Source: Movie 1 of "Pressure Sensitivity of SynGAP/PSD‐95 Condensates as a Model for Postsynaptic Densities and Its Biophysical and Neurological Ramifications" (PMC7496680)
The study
The authors test how hydrostatic pressure affects liquid-liquid phase separation of two purified postsynaptic density proteins, SynGAP and PSD-95, mixed 1:1 in buffer. There are no cells in the sample. They use turbidity, light microscopy and fluorescence binding measurements in high-pressure sample cells.

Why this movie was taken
It gives a continuous view of the sample while pressure is released at 25 °C, to accompany still images taken at selected pressures. It is unlabelled transmitted-light microscopy (grey levels, no fluorescent marker), focused in the bulk of the solution rather than on the window surface. The opening text gives 90 µM human SynGAP/PSD-95 (the supplement prints mM, probably a typing error); buffer 50 mM Tris, 150 mM NaCl, pH 7.4. Single panel: temperature printed top left, pressure in bar top right, reading 1249.9 in the first frame and 9.6 in the last. The meaning of the readout's colour is not stated. No clock or scale bar is given.

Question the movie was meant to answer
Does the appearance of the solution change as pressure is released, and if so, at what pressure and how?

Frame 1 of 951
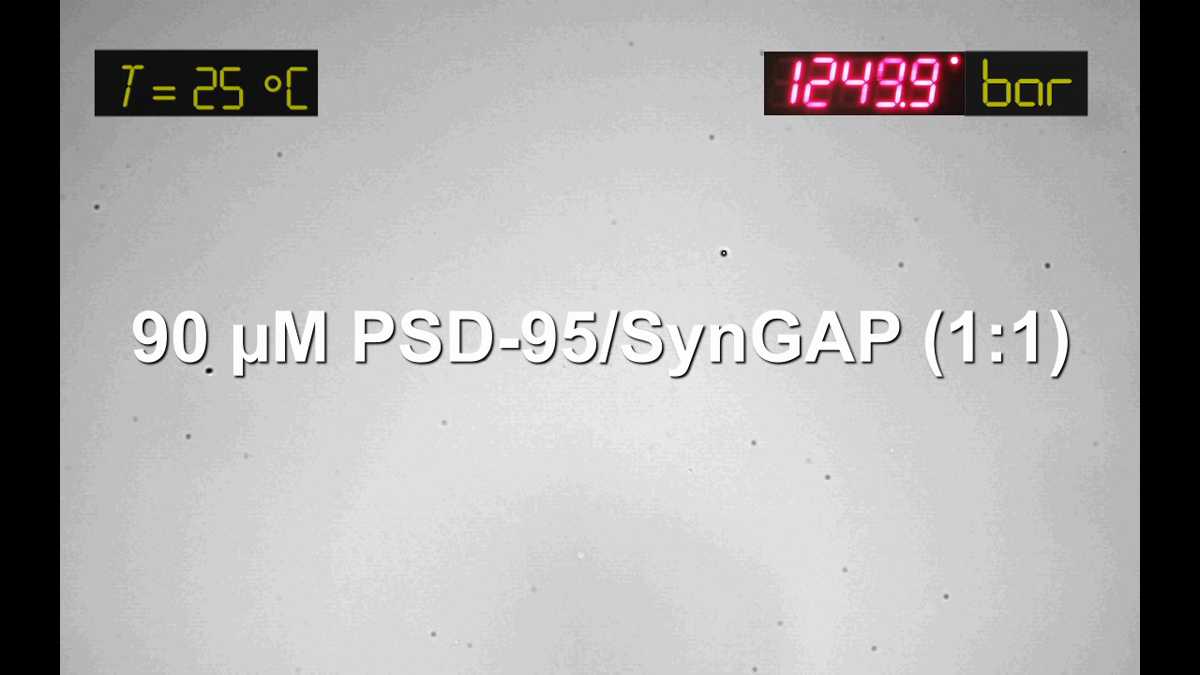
Two purified postsynaptic proteins share this buffer, and under 1249.9 bar they appear to be largely one mixed solution. From other work, SynGAP's coiled coil assembles into trimers, and its C-terminal tail binds the PDZ3-SH3-GK region of PSD-95. Because each trimer offers several tails, the partners can crosslink into a network that separates from dilute solution as protein-rich liquid droplets, at micromolar concentrations at ambient pressure. This is a model for how the postsynaptic density, the scaffold beneath excitatory synapses, concentrates its proteins without a membrane.

Pressure favours whichever state occupies less total volume, counting protein and surrounding water. If the condensed network leaves poorly packed voids, or if binding releases water held tightly around charged groups, compression should favour dispersed proteins, and releasing it should let droplets return. The movie tests this at a constant 25 °C.

At the start, the bulk transmits light almost evenly, with no dense droplet population; contrast here would come from refractive-index differences between protein-rich and dilute phases. The sparse dark specks could be dust, window deposits or a few residual droplets, and one frame cannot distinguish these. Nor does clear solution mean the proteins are unbound: small SynGAP/PSD-95 complexes would be invisible.

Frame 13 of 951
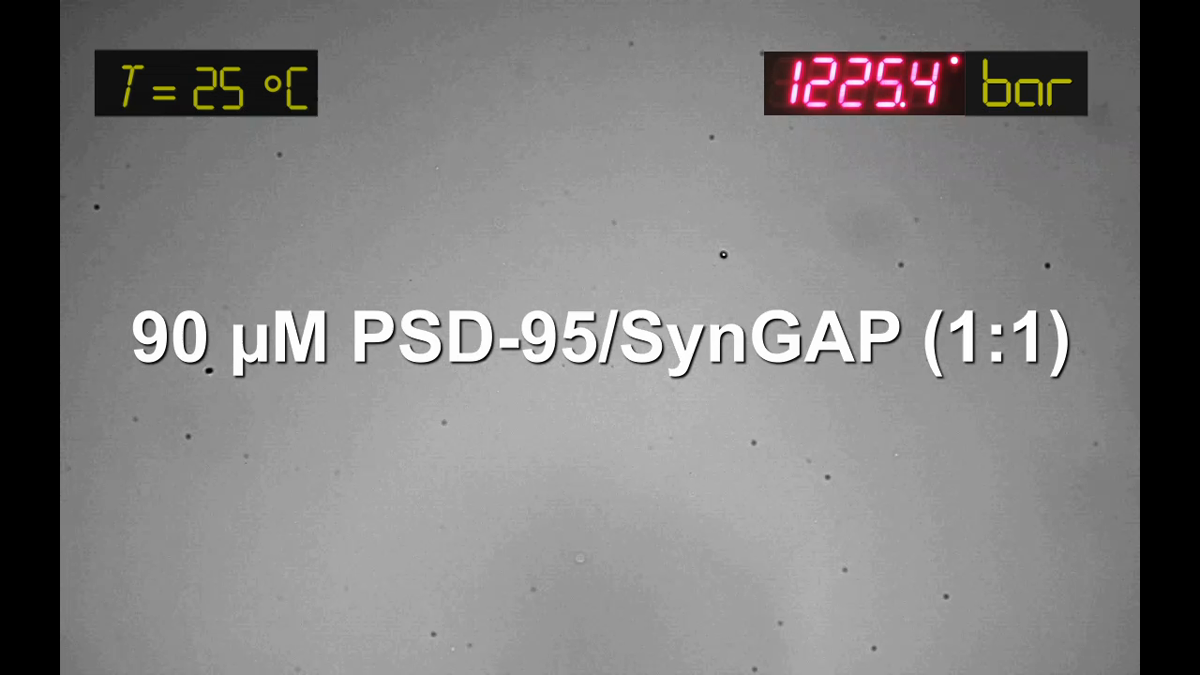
SynGAP and PSD-95 still appear to be one mixed solution, and the darker field is probably not clouding. Transmitted light rises slightly at first, then falls from about 1237 bar, with most of the loss in one abrupt step between 1229.0 and 1225.4 bar. If SynGAP trimers and PSD-95 were crosslinking into many clusters too small to resolve, the light they scatter should veil the fixed specks and lower their contrast. Most of the specks instead stand out more strongly as the field darkens, and the bulk between them gains no clear grain. A change in lamp or camera setting explains this combination better.

Small soluble complexes, or a few clusters below the resolution, would still escape detection. A true transition should bring haze or droplets that persist and strengthen as pressure falls. The specks have kept essentially the same places, so most are probably deposits on windows or optics rather than freely suspended droplets.

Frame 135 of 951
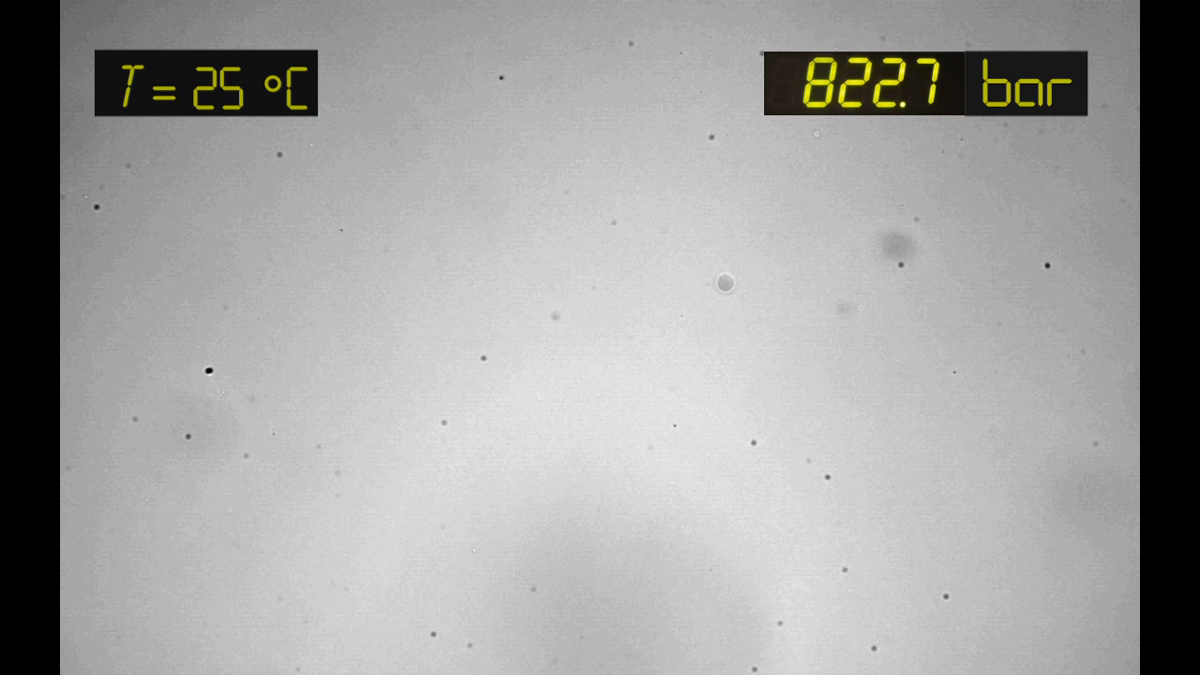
SynGAP and PSD-95 still appear largely mixed after about 400 bar of release: the bulk remains clear at 822.7 bar, with no spreading population of droplets. The light recovers fully by about 1199 bar and then rises and falls without a lasting loss, whereas growing droplets should scatter progressively more light. This strengthens the view that a lamp or camera change, not clouding, caused the early dimming.

Pressure therefore probably still holds the proteins on the dispersed side of their phase boundary, although small SynGAP/PSD-95 complexes could be forming unseen. A delay in nucleation could also keep an already supersaturated solution clear.

Most specks stay fixed, but a few objects are suspended. One ringed particle drifts slowly and blurs, while a diffuse body nearby sharpens, as expected for objects moving through the focal plane; their changing size is not evidence of growth. They could be dust or residual protein-rich material, and they are too few to mark a bulk transition.

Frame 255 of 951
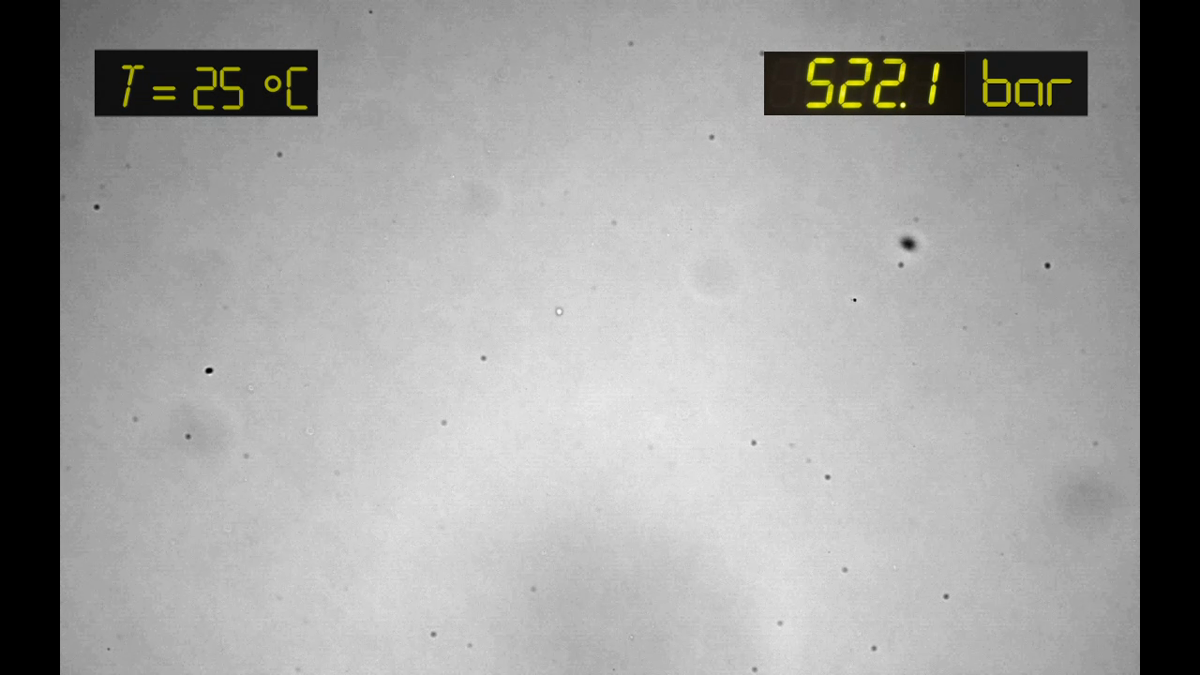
SynGAP and PSD-95 still appear to be one largely mixed solution after release to 522.1 bar. The bulk dims near 600 bar but brightens again without a lasting haze or a growing droplet population, so this resembles the earlier illumination fluctuations. If droplets are the low-pressure state, their boundary probably lies lower still, unless slow nucleation is hiding it. From other work, most folded proteins withstand pressures in this range, so compression is more likely to weaken contacts between the partners, or alter their hydration, than to unfold them.

The few suspended particles continue through the focal plane. One turns from a grey blur into a sharp dark point near 688 bar, then into a small bright-centred ring by 522.1 bar, while the ringed particle fades and its diffuse neighbour sharpens. Contrast that reverses through focus reports position, not protein condensing. Slow settling, flow or a focus shift could cause it, and the particles' composition remains unknown.

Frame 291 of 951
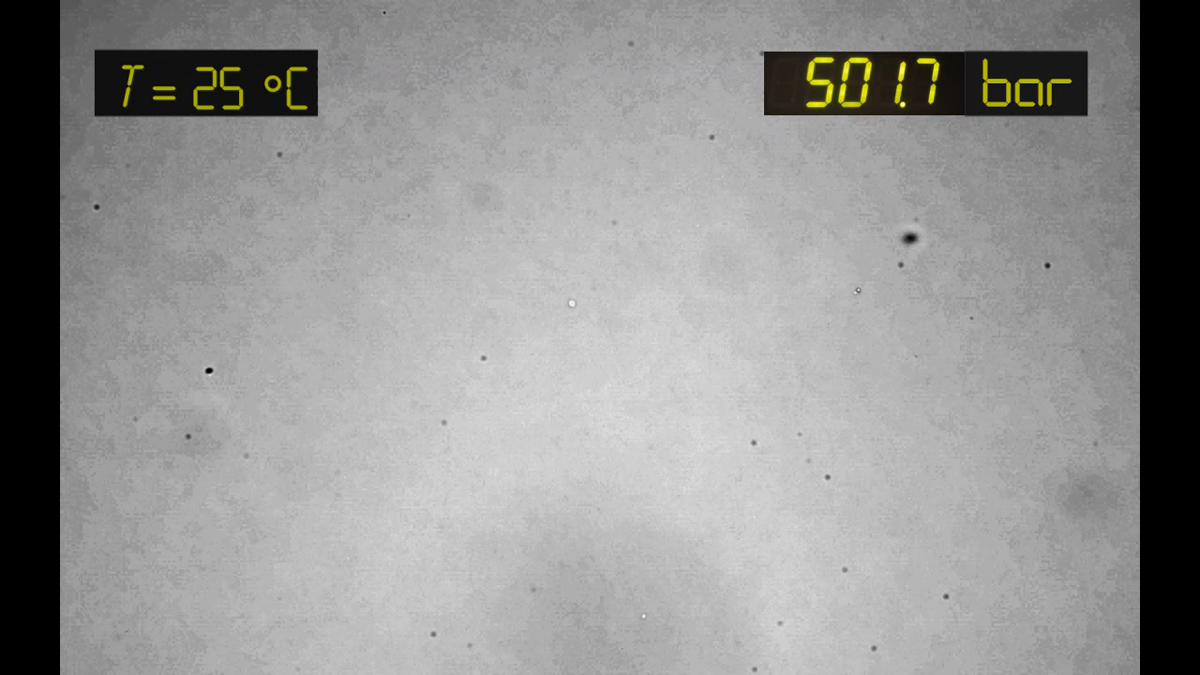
SynGAP and PSD-95 still show no bulk phase separation at 501.7 bar: the solution dims a little and partly recovers, with no spreading droplet population. The patchy mottling now visible comes and goes and looks like video compression, so I would not read it as nascent clusters. Pressure is also falling far more slowly per frame than before. If frames are evenly timed, the proteins have had longer to nucleate near 500 bar, which slightly weakens the idea that slow nucleation alone is hiding an already crossed boundary. Small soluble complexes would still escape detection.

The suspended particles again behave as passengers. Several drift in roughly the same direction by different amounts, favouring gentle flow, and another dark point becomes a small bright-centred ring as it passes through focus. The largest dark particle is elongated and appears to turn; a relaxed liquid droplet should be rounded by surface tension, so this one is more likely debris or a solid aggregate.

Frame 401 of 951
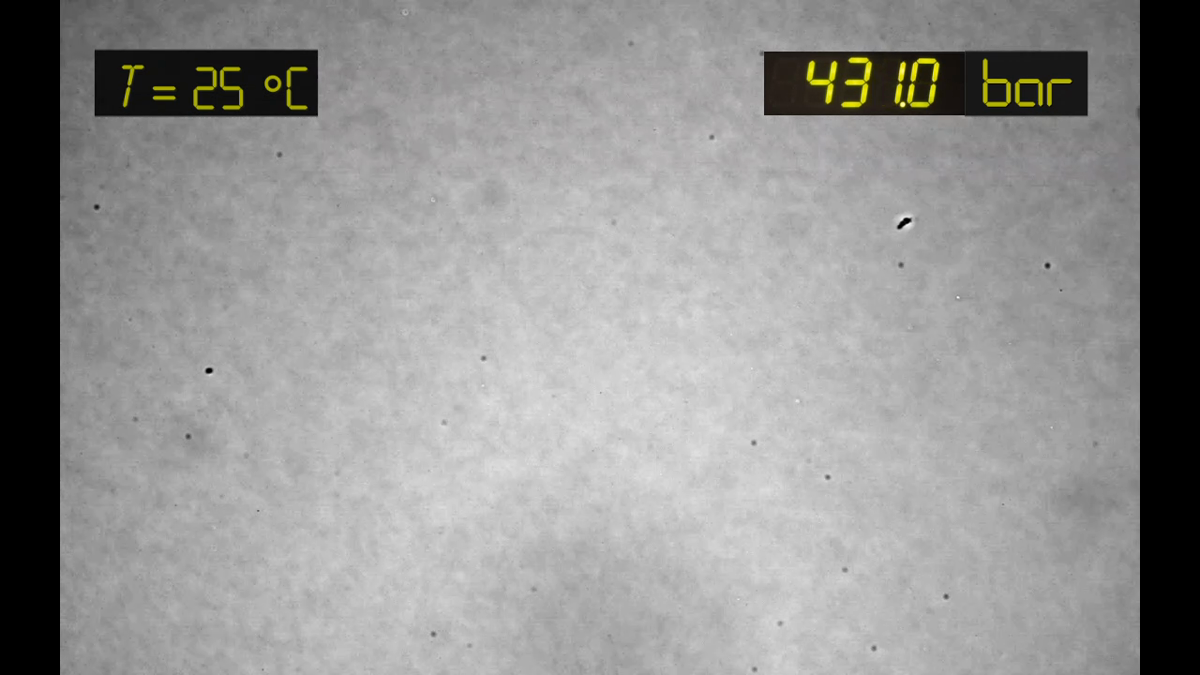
SynGAP and PSD-95 are probably beginning to phase-separate. From about 470 to 431.0 bar the bulk gains a soft, cloudy mottling that strengthens steadily across the field, unlike the earlier texture that came and went. Lower pressure would stabilise the crosslinked network, so protein-rich droplets could be nucleating throughout the solution; many small ones above and below focus would overlap as blurred patches of differing refractive index. A few tiny bright or dark points also appear in new places, but they could be drifting particles.

No dense population of sharp droplets is visible yet, and video compression may add to the texture, so the onset is tentative. If the mottling is condensate, it should coarsen into distinct round droplets as pressure falls further.

The largest suspended particle comes into focus as a kinked, turning rod, strengthening the case for debris or solid aggregate. The fixed specks remain unchanged.

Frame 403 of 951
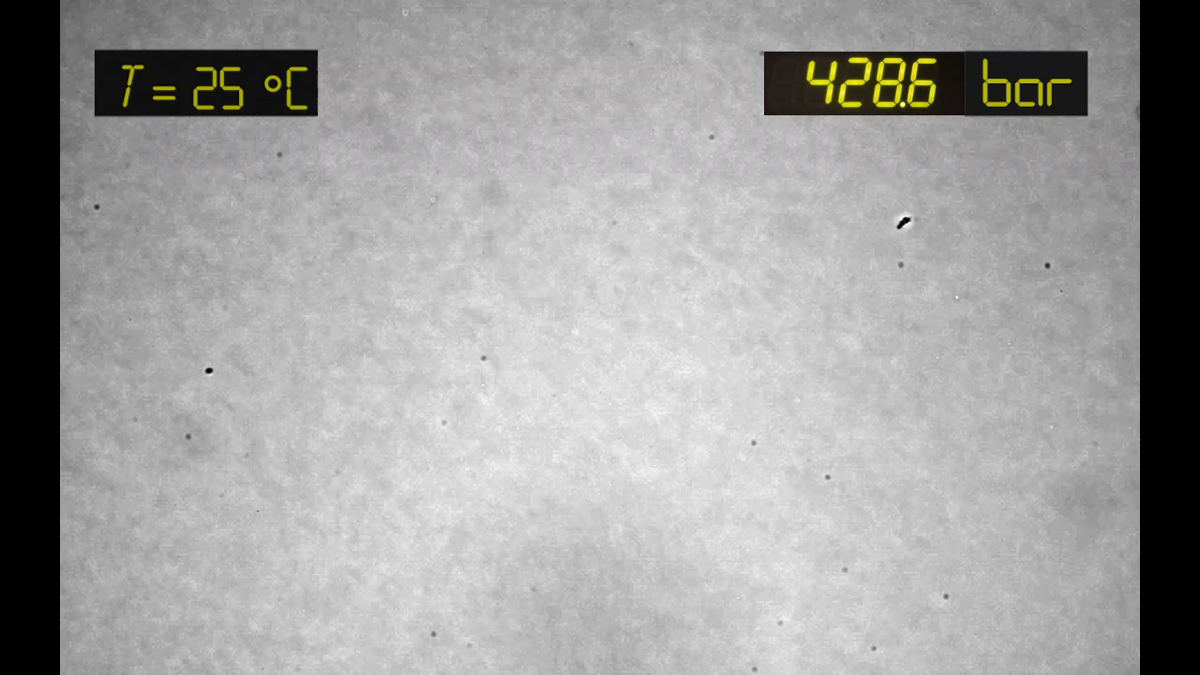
SynGAP and PSD-95 show no clear further step toward phase separation over this 2.4 bar release, but the cloudiness that suggested its onset persists. The solution transmits slightly more light at 428.6 bar, within the fluctuations seen before, and no new round droplets stand out.

The finest grain changes across the whole field at once while the rod and larger specks barely move, and several faint points from 431.0 bar fade or vanish. That level of detail is probably video compression being refreshed, which makes the faintest points weak candidates for nuclei. The broader cloudy patches, by contrast, mostly keep their places through the refresh, as something really present in the solution should.

Many small protein-rich bodies lying out of focus could produce such patches, and so could slow variations in refractive index as the fluid expands. Early condensation therefore remains probable but unproven, and distinct droplets that persist and grow as pressure falls would settle it.

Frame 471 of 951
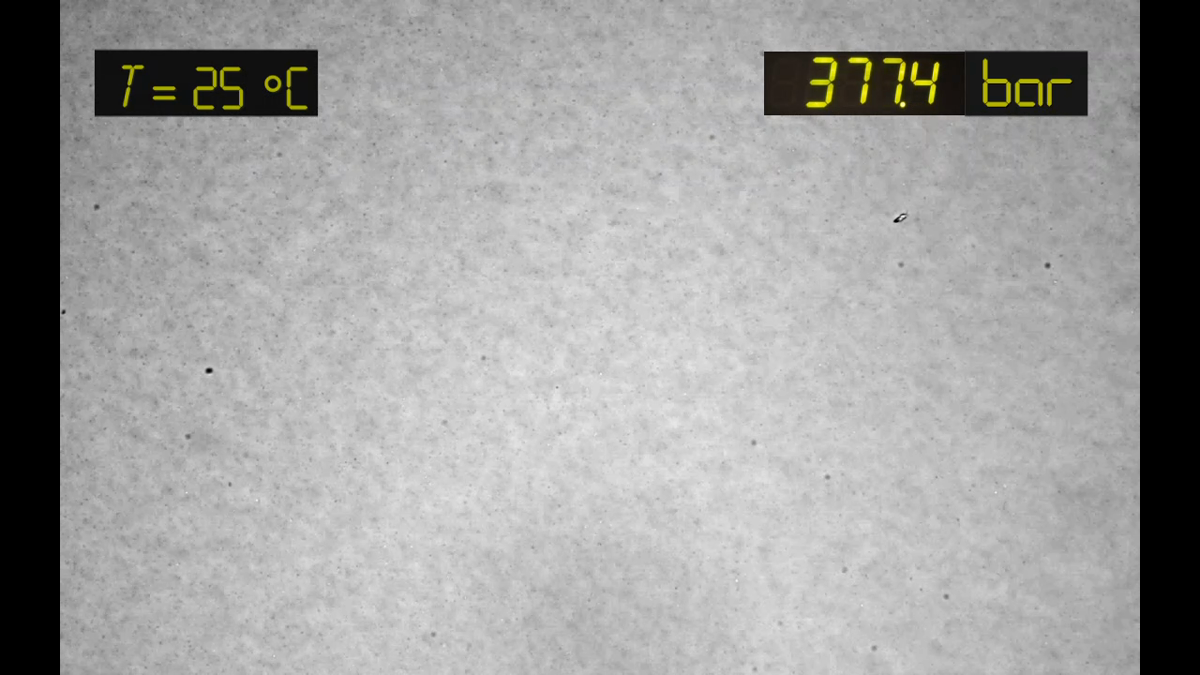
SynGAP and PSD-95 are now probably separating throughout the solution. Clearly distinct dark points number only about ten in the bulk at 428.6 bar, begin to multiply near 410 bar, are conspicuous by 400 bar, and reach several hundred by 377.4 bar. Appearance almost everywhere at once suits nucleation from a uniformly supersaturated mixture, with lower pressure letting enough SynGAP trimer and PSD-95 contacts persist to build protein-rich droplets. Because the cloudy texture came first, condensate too small or too far out of focus to resolve may have been gathering before the points appeared.

The grain looks softer near 385 bar, but this is not remixing: the fixed specks lose about two fifths of their contrast at the same moment and are recovering by 377.4 bar. The whole image flattens, probably through lighting or camera settings. Measured against the specks, the points keep multiplying through the dip.

The points are too small to show round shape or fusion, so solid clusters are not excluded, and compression still affects the finest texture. Persistence and growth would confirm droplets. The rod turns bright-centred, more likely through defocus than dissolution.

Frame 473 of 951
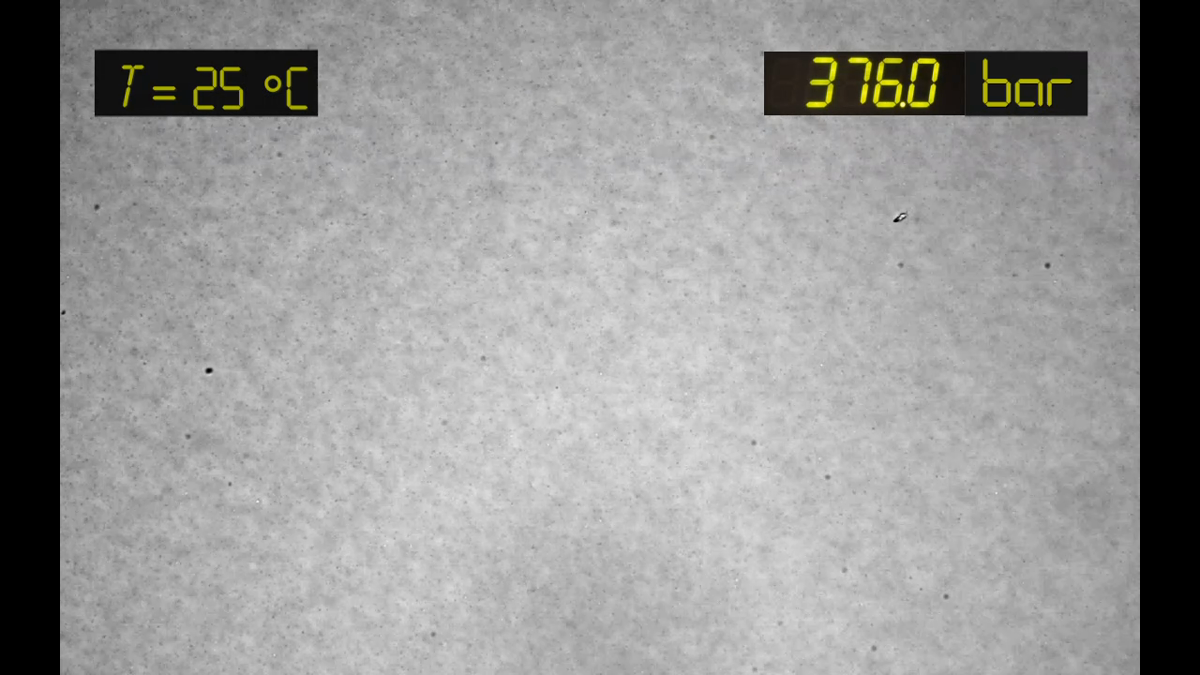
SynGAP and PSD-95 keep the probable early droplet population through this 1.4 bar release, with no clear further step. Tiny dark points remain scattered throughout the bulk at 376.0 bar, and the grain looks slightly denser. The solution also transmits a little less light, as more scattering would produce, but the change is no larger than earlier illumination fluctuations, and the fixed specks regain a little contrast too.

About four in five of the distinct points keep their places from 377.4 bar, far more than chance overlap would give, although the finest grain is redrawn. The points are therefore real bodies that move little between these moments. The unmatched ones are mostly the faintest, which Brownian motion could carry out of focus or compression could redraw.

No point has visibly grown, rounded or fused, so liquid behaviour is still undemonstrated. Onset above this pressure, near 410 bar, remains probable, pending growth at lower pressure.

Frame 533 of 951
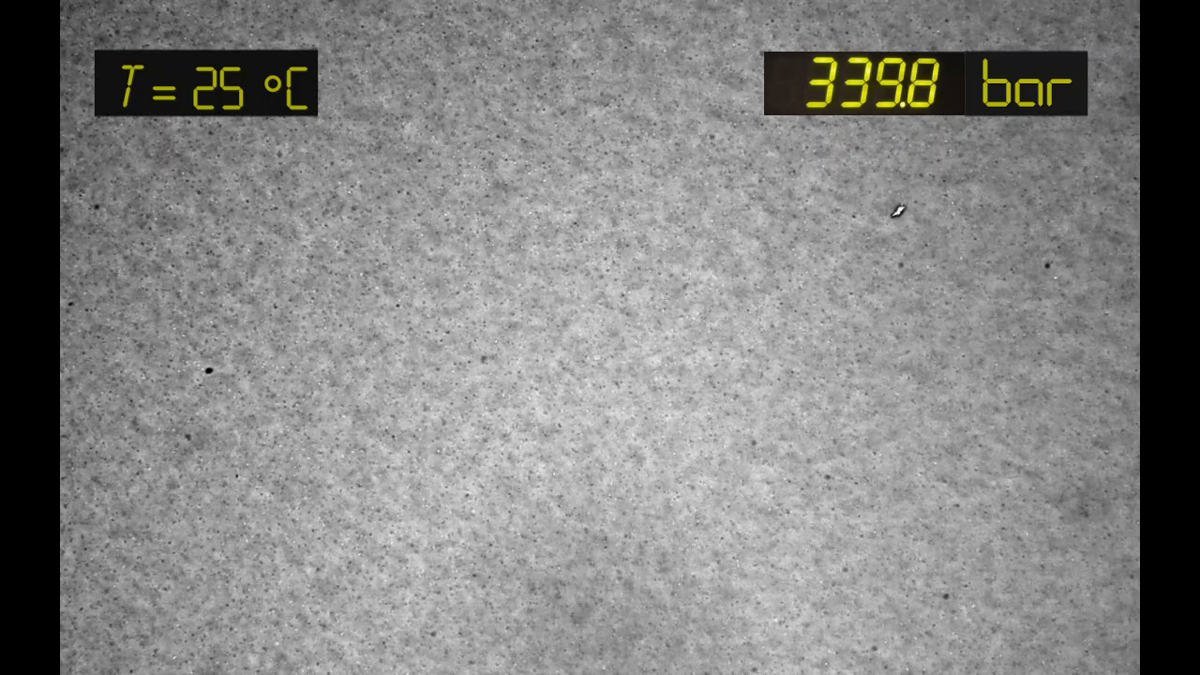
SynGAP and PSD-95 are now almost certainly phase-separating throughout the solution. From 376.0 to 339.8 bar the tiny points multiply and gain contrast step by step, reaching a few times as many, until they pepper the whole bulk. Neither flicker nor compression explains this well, because the larger fixed specks have regained their usual contrast while the points go on multiplying. Each small pressure drop probably tips more SynGAP trimers and PSD-95 into the crosslinked network, so material keeps moving from the dilute phase into condensate, through new nuclei, growth of existing ones, or both.

Bright points now accompany the dark ones, as expected if small bodies of higher refractive index lie at different depths around the focal plane. The field also darkens overall and the fainter fixed specks sink into the grain, consistent with rising scatter, though illumination has fluctuated before.

The points remain too small to show roundness or fusion, so liquid droplets are likely but unproven. The bright-centred rod drifts and turns slightly without dissolving or seeding visible condensate around itself.

